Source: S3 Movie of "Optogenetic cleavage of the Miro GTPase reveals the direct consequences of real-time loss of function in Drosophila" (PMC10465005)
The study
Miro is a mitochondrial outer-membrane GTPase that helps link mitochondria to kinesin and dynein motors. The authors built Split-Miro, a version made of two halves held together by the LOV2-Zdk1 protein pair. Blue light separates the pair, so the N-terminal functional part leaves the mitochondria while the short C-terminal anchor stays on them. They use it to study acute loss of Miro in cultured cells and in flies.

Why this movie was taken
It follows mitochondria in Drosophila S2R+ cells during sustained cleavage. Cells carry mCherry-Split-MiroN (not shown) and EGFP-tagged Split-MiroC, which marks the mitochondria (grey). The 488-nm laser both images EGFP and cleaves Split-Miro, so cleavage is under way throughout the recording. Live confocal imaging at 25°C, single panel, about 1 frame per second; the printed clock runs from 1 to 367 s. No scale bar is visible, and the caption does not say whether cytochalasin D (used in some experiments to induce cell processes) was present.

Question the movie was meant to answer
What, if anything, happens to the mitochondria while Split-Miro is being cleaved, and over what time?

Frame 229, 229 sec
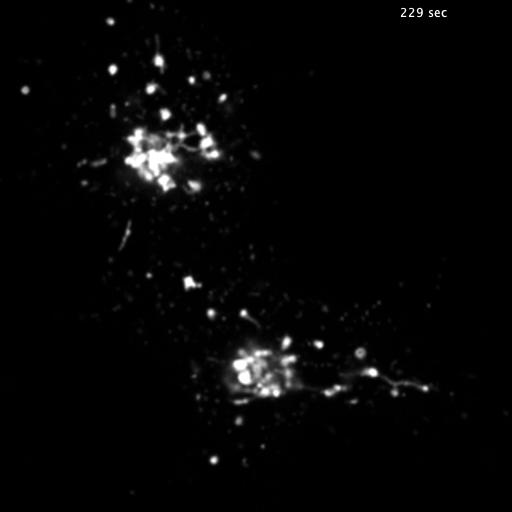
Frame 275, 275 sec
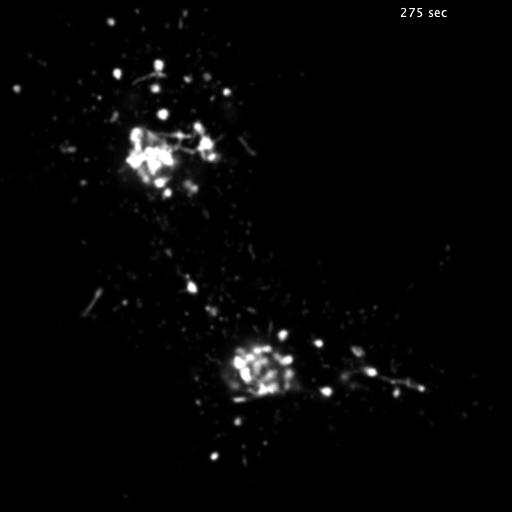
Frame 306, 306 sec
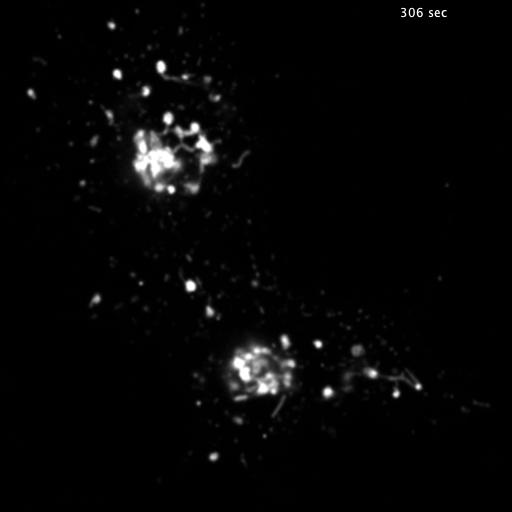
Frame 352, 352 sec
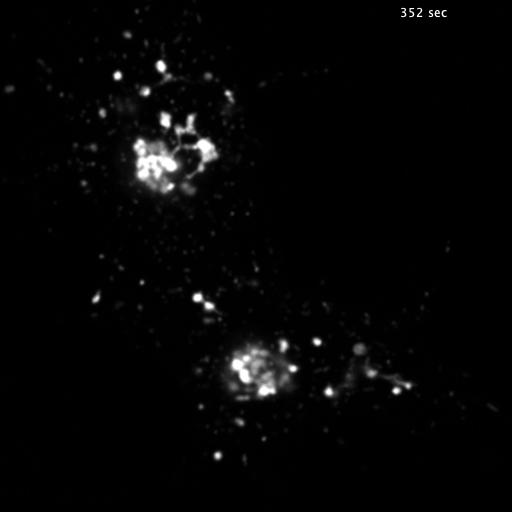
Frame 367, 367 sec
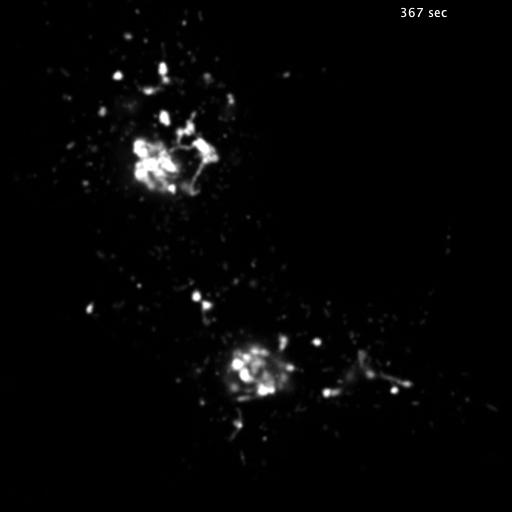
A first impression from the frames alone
A bead parked for minutes moves inward by extending a tubule and then drawing its body along it. The outermost bead, derived from a compacting rod, is nearly stationary from about 105 s to 352 s. It then grows an inward tail, becomes a long tubule reaching a nearer mitochondrion by 360-362 s, and is a nearer bead with short tails by 367 s. A mitochondrion between the cells behaves similarly at 207-229 s, sending a tail ahead of its body. Inference: when few motors are attached, one small patch of membrane may be pulled first and the body follows by membrane tension, giving inchworm-like transport rather than carriage of a whole rigid organelle. It also shows that a parked bead is not permanently disabled.

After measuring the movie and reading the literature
Parked mitochondrial bead unspools into a thread inward
After light-induced Miro loss, one rounded mitochondrion that had barely moved for about four minutes sprouts a thin thread, empties into it within ten seconds, and ends up joined to, or lying on top of, a neighbour nearer the cell centre.

When Split-Miro is cleaved, long mitochondria shorten into bright beads. The outermost bead of the lower cell forms from a compacting rod and then sits almost still, drifting about 14 pixels in 251 s. At frame 357 a thin thread emerges on its inward side, with no sign of one a frame earlier. The tip advances roughly 3-6 pixels per second and meets a nearer mitochondrion at about frame 361-362, when the rear has moved only about 5 pixels. The bead empties into the thread, losing about half its signal, and the rear then sweeps inward. Stage drift and loss of the whole bead from focus do not explain this.

One part must be corrected. The bright object at frame 367 is a separate mitochondrion that had been there for minutes; its signal about doubles when the unspooled bead arrives. Total signal falls by about a fifth, so the transfer is not shown to be complete, and merger cannot be told from overlap.

The better case of tail-first travel is frames 205-232: a tail grows for about ten seconds while the body barely moves, then the compact body follows in steps.

This is not the usual mode of movement. Of 33 bead-with-tail episodes, only these two are clear; two are ambiguous, three moves are bodily or two-tailed, and most bodies stay put. In S4, also cleaved, one body advances some 11-13 pixels after a tail and partly settles back. In S5, with wt-Miro, tails extend but no clear body-following was found. Tail detections are as few in S4 as in S5 (7 and 6), so there is no evidence that cleavage causes the behaviour; the movies are too unequal for a proper test.

The simplest account is mitochondrial dynamic tubulation, well described in mammalian cells. Tubulation there is repressed by Miro1 knockdown, but endogenous Miro is detectable in S2R+ cells and the authors' scheme leaves other motor links, so persistence here does not prove Miro independence.

The figures that show this kind of experiment report collapse, tension and motility, not tubes drawn from parked beads. The idea that sparse motors cause inchworm transport is untested: no motor or microtubule was imaged. What is seen is that a rounded mitochondrion parked for minutes can move again. A decisive test would count tail-first and whole-body moves in the same cells before and after cleavage, with endogenous Miro depleted, a matrix marker imaged without blue light, and tagged motors.

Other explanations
1) Bead leaves focus while another mitochondrion supplies the tubule: the tail is attached to the bead from its first frame and bead signal falls in step with tail growth; about 3%. Partial loss of focus is not excluded, since total signal falls. 2) A pre-existing faint tether along which the bead recoils: profiles show only background between the two at f354-356 and a tip that advances frame by frame; a tether below detection is possible; about 8%. 3) A growing microtubule tip or another organelle pulling the membrane: indistinguishable here; about 10%. 4) Passive collapse recoil, the paper's model: fits earlier shortening and perhaps the fast late rear movement, not a new tube after four minutes at rest. 5) Overlap in projection rather than fusion at the end: open, roughly even odds.

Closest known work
Nearest: PMC7478960 (opened, passages). KIF5B-driven mitochondrial dynamic tubulation; thin tubules extend, retract and fuse; Miro1 knockdown greatly represses it. Same: thin tubes from a body reaching neighbours. Left as new: a rounded, parked mitochondrion in fly cells under Split-Miro cleavage whose whole body follows or empties into the tube (2 clear events). Others: PMC10215794 (opened, review): extensions form on immobilised organelles and are promoted when motility is inhibited; bridges thicken after fusion. PMC10998583 (opened, passages): body-tail mitochondria under force; tubes retract, break or reach others; outcome is fission or retrieval. PMC10369933 (opened, passages): kinesin-1 and RIC-7 at the leading end of axonal mitochondria, anterograde flux persisting without Miro; no tube. PMC6013701 (opened, passages): leading and rear tips of rods move at different speeds, rear faster in retrograde runs; about 13% length change. PMC5793800 (opened, passages): TRAK and motors remain on Miro1/2-null mitochondria.

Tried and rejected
Drift, duplicated frames and splices: none that matter. Focus loss of the whole bead: rejected by kymograph. First estimate of body-following (7 of 34): rejected after jump-guarded tracking and kymographs. First statement that S4 has no body-following: wrong, one event found. Comparing tail counts (main 35, S4 7, S5 6; 561-nm phases 1 and 0): rejected, since brightness, cell number, spread and duration differ and many S5 detections are chance neighbours. Taken at face value the counts would favour more tails in this movie, but S4, also cleaved, is as low as wt-Miro S5, which speaks against a cleavage effect. Speeds stay in pixels because the movie has no scale. Bead signal is near the display ceiling, so bead totals are lower bounds.

